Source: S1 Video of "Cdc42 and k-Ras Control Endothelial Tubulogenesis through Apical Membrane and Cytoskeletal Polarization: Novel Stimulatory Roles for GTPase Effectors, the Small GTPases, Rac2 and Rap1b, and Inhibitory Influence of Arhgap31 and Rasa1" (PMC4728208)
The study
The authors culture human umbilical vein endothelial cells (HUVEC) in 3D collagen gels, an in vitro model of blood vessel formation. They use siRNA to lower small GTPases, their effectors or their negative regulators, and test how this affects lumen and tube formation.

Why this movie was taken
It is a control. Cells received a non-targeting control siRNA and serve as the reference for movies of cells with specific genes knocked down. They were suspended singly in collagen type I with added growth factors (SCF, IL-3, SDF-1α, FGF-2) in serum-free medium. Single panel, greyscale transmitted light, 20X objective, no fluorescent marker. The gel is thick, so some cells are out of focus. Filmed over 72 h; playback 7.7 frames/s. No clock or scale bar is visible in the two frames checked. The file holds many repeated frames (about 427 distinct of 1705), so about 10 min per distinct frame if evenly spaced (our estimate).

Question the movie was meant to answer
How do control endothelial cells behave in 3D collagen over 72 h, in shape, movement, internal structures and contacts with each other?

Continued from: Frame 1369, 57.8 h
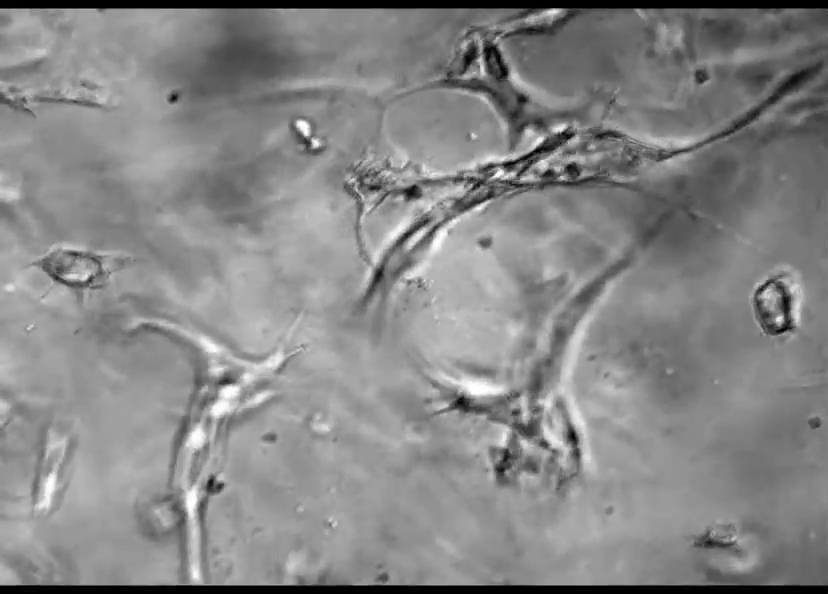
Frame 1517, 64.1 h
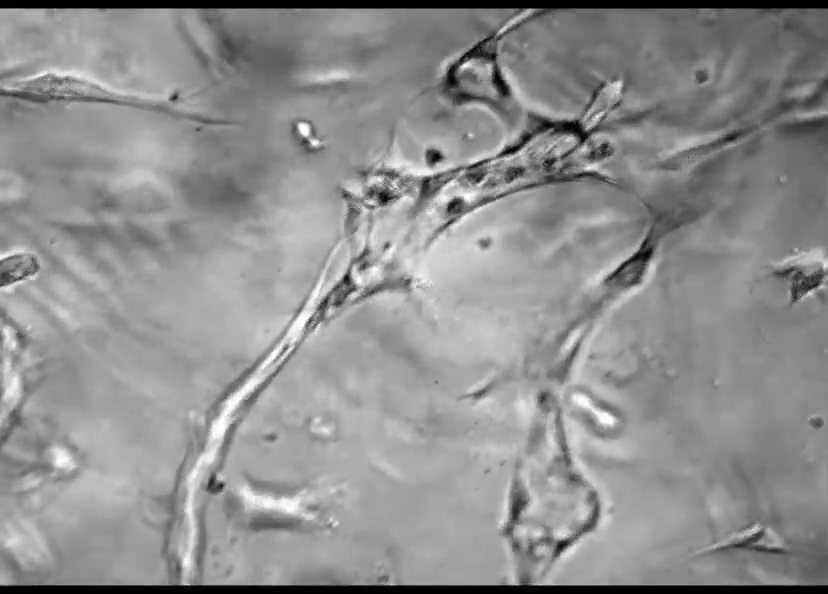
The endothelial cells are joining the separate lower-left cord to the main network, then pruning its competing branch. The Y-shaped cord sends one arm to the lone left cell by 58.9 h and the other to the main cord's foot by about 59.3 h. The second link thickens by 60.9 h, while the first fades and is gone by 62.0 h, leaving one smooth cord. This fits tension aligning cells along the surviving path. The cord now has long parallel edges around a bright centre, reviving the tube reading, although defocus could produce this.

The main junction is not yet secure. Its left clump compacts into a granular ball by 59.6 h, held by a single thread, and near 62.0-62.5 h the main cord parts from the lower-left cord altogether. The clump respreads and the gap refills by about 62.9 h. The lower cluster's left process lengthens but retracts by about 62.5 h without a visible contact, as the cluster elongates downward around a large pale space: a lumen or an intercellular gap. Its right cord separates from the main cord by 62.0 h, then reconnects through a fine arc by 64.1 h.

The isolated right cell briefly extends back along its trace at 58.9 h, withdraws, and later respreads, so its rounding was also reversible.

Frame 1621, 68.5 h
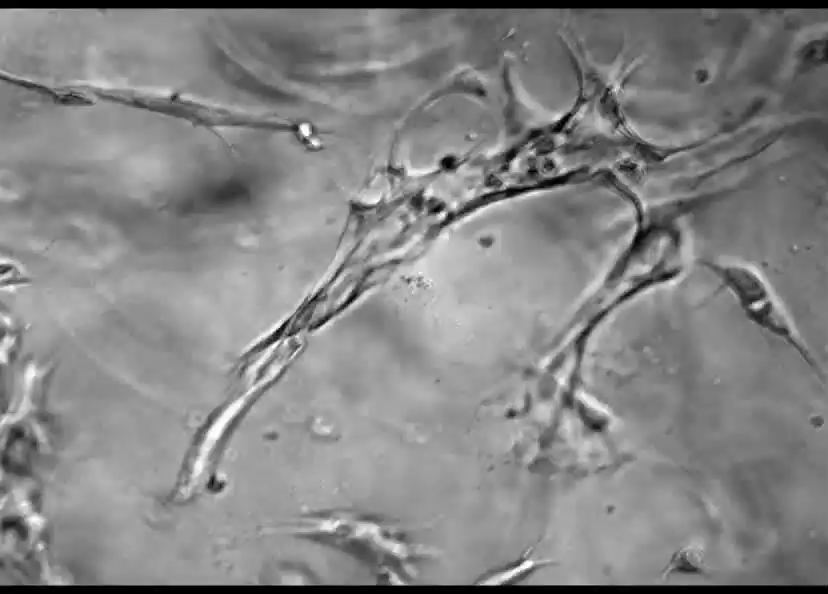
The endothelial cells are reinforcing the core of the network while its outer ends lose anchorage. At the main junction's ragged lower side, a dark process grows from the main cord from about 65.0 h and meets the lower-left cord by 65.7-65.9 h. That contact fails at 66.0-66.4 h, then both sides extend again and join by about 66.9 h. The repaired edge smooths and draws inward, and with the opposite edge it now outlines a broad, clear space holding dark bodies that shift between frames. This is the best lumen candidate so far: broad junctions with similar mobile bodies appear in the study's other control recording, described there as forming lumens. Without optical sections, a gap or a thin cell sheet remains possible.

The fine arc to the right cord thickens steadily, so that reconnection held. The lower-left cord loses its outer attachment around 67-67.7 h and shortens to a blunt end, probably by contraction. The lower cluster's large pale space shrinks from about 66.3 h as it compacts upward and fans out, so this was not a lasting lumen.

The upper ring opens by 68.5 h, while its neighbouring sprout becomes a branched, multi-spiked star. The isolated right cell appears to touch the right cord near 67.2-67.6 h, pulls back by 68 h, then elongates and points toward it again.

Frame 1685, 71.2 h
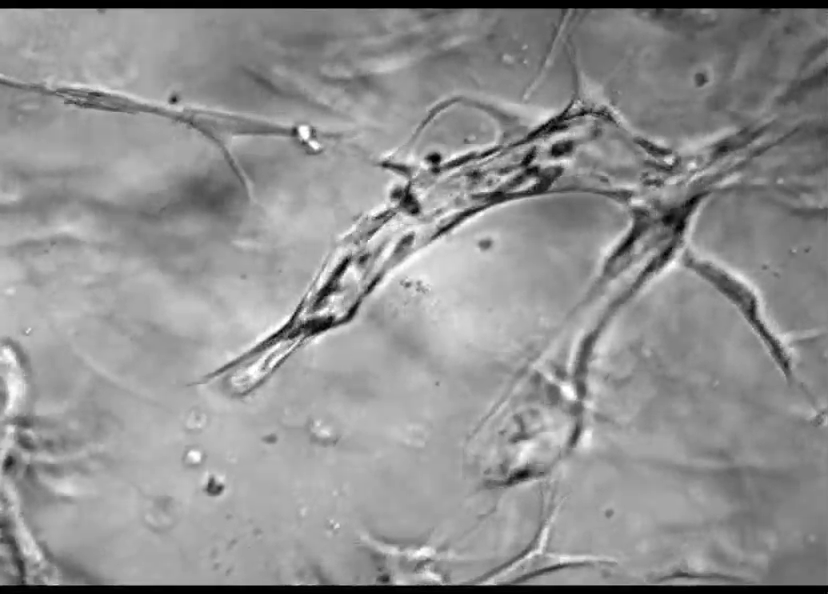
The endothelial cells end the movie by consolidating the network's core: the fine arc to the right cord becomes a broad junction by about 69.8 h. The isolated right cell touches that junction again by 68.9 h and stays attached as it stretches into a thin limb. The upper ring recloses by about 69.3 h, while the spiky star collapses into one taut peak, as protrusion gives way to contraction.

The main cord's unanchored left end keeps shortening, leaving small bodies behind, as its middle widens and dark contents shift between its edges. The right cord also keeps long parallel edges around a pale centre. These remain the strongest lumen candidates, and the main cord resembles the broad bodies in the study's other control recording, but flattened cells side by side remain possible without optical sections. The lower cluster reshapes from a fan into a basket around a pale space, and a branched cell below sends threads toward it, contact uncertain.

Over 71 h, control cells thus form multicellular cords readily, but most individual links remain provisional.

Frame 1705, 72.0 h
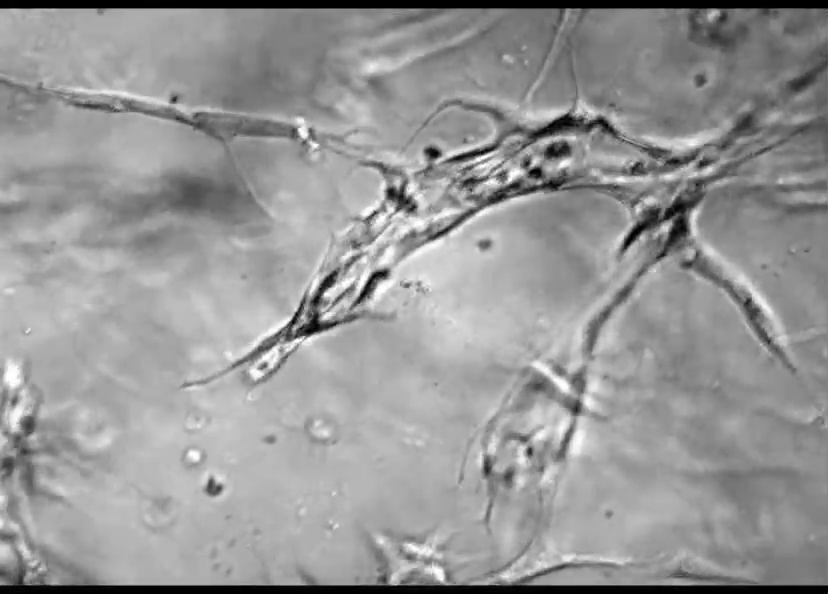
The endothelial cells are still remodelling as the movie ends, and the right cord is losing the definition of one of its two sides. Its inner edge fades from about 71 h while cell material remains as a dark, tapered process at the junction, and by 72.0 h only a faint line marks that side while the outer edge stays sharp. The two edges did not draw together before this one faded, so a cell has probably thinned or withdrawn along it, or slipped out of focus. That weakens this cord as a lumen candidate without settling it, since both a tube wall and one of two neighbouring cells could retract this way. The main cord keeps both edges around clustered dark bodies, so it is the best remaining lumen candidate.

The right-hand limb also withdraws its thin tip and thickens, yet stays joined. New protrusions continue: the upper-left cell extends fine threads that appear to reach the main cord as its side branch thins, the main cord's lower end sprouts sideways by 71.9 h, and the basket-shaped cluster sends processes toward the branched cell below. Even at 72 h, this control network is not a settled structure.

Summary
Endothelial cells in collagen build a network by protruding, adhering to neighbours and pulling. Integrin adhesion, actin protrusion and actomyosin contraction probably drive this, though none was imaged. At 0 h most cells are rounded and lie singly or in small groups. From about 3 h they extend processes, elongate and meet, forming multicellular cords by 8.5 h and branched networks by 14-21 h. The cords enclose a first mesh opening by about 25.6 h, but it breaks around 38 h. A new left bridge spans much of the same region from about 42 h, and a right-hand link helps close it from about 47 to 51 h. Long links then fail between about 51 and 57 h, while cells gather into a broader main cord. This cord joins the lower-left cord around 59-60 h, parts from it near 62 h, and is resealed by about 66.9 h; its junction with the right cord is broad by 69.8 h. At 72 h cells still protrude and withdraw, so the network has a persistent but reshaping core and provisional outer links.

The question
The movie answers this partly. It is clear for shape, movement and contacts: control cells change from round (0 h) to elongated and branched (21.0 h), migrate, extend and retract processes, and form cords and meshes (46.6 h) whose links repeatedly break and reform (57.8, 72.0 h). Contact is established only between in-focus cells, and junction molecules are not shown. Internal structures are only partly resolved. Many compartments and paired edges come and go. The best lumen candidate is the main cord: from about 67 h smooth continuous edges enclose a broad space with shifting bodies, like the bodies in the study's second control recording, described there as forming lumens. Optical sections would be needed to prove it, and the right cord's paired edges stay ambiguous. One field cannot show how typical this is. The causes are also open: cells with lowered RhoA still break links, and cells with lowered Cdc42 still send out and withdraw processes, so retraction and protrusion here cannot be assigned to those GTPases.

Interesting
1. Retracting cells leave tethers that others reuse: the right-hand thread formed after 40.9 h thickened from both ends around 47.7 h, and a cell body later moved along it. Reuse is fairly certain; whether the guide is membrane, aligned collagen or a proteolysed tunnel is not. In related cultures, tunnels need the protease MT1-MMP to form, but cells then remodel within them without it [PMC9441561]. Label membranes, image collagen by reflection, and block MT1-MMP only after a tether exists: reuse should continue along a tunnel already made.

2. Detached cells round up but recover: the right-hand cell rounds by 57.8 h, respreads, and rejoins by 68.9 h. Losing a link is thus not death; in zebrafish vessels, pruning likewise proceeds by cell rearrangement, typically without apoptosis [PMC4401649]. Recovery is clear, the mechanism a guess. Use a myosin or RhoA activity sensor, a caspase dye and ROCK inhibition.

3. The main cord becomes roughly two to three times wider while outer links fail (46.6 to 72.0 h), and I recognised no divisions. Cells may be recruited into the core, but flattening, lumen opening or unseen division could also widen it. Confidence is low to moderate. Track labelled nuclei and membranes in confocal stacks, with EdU to detect DNA synthesis.

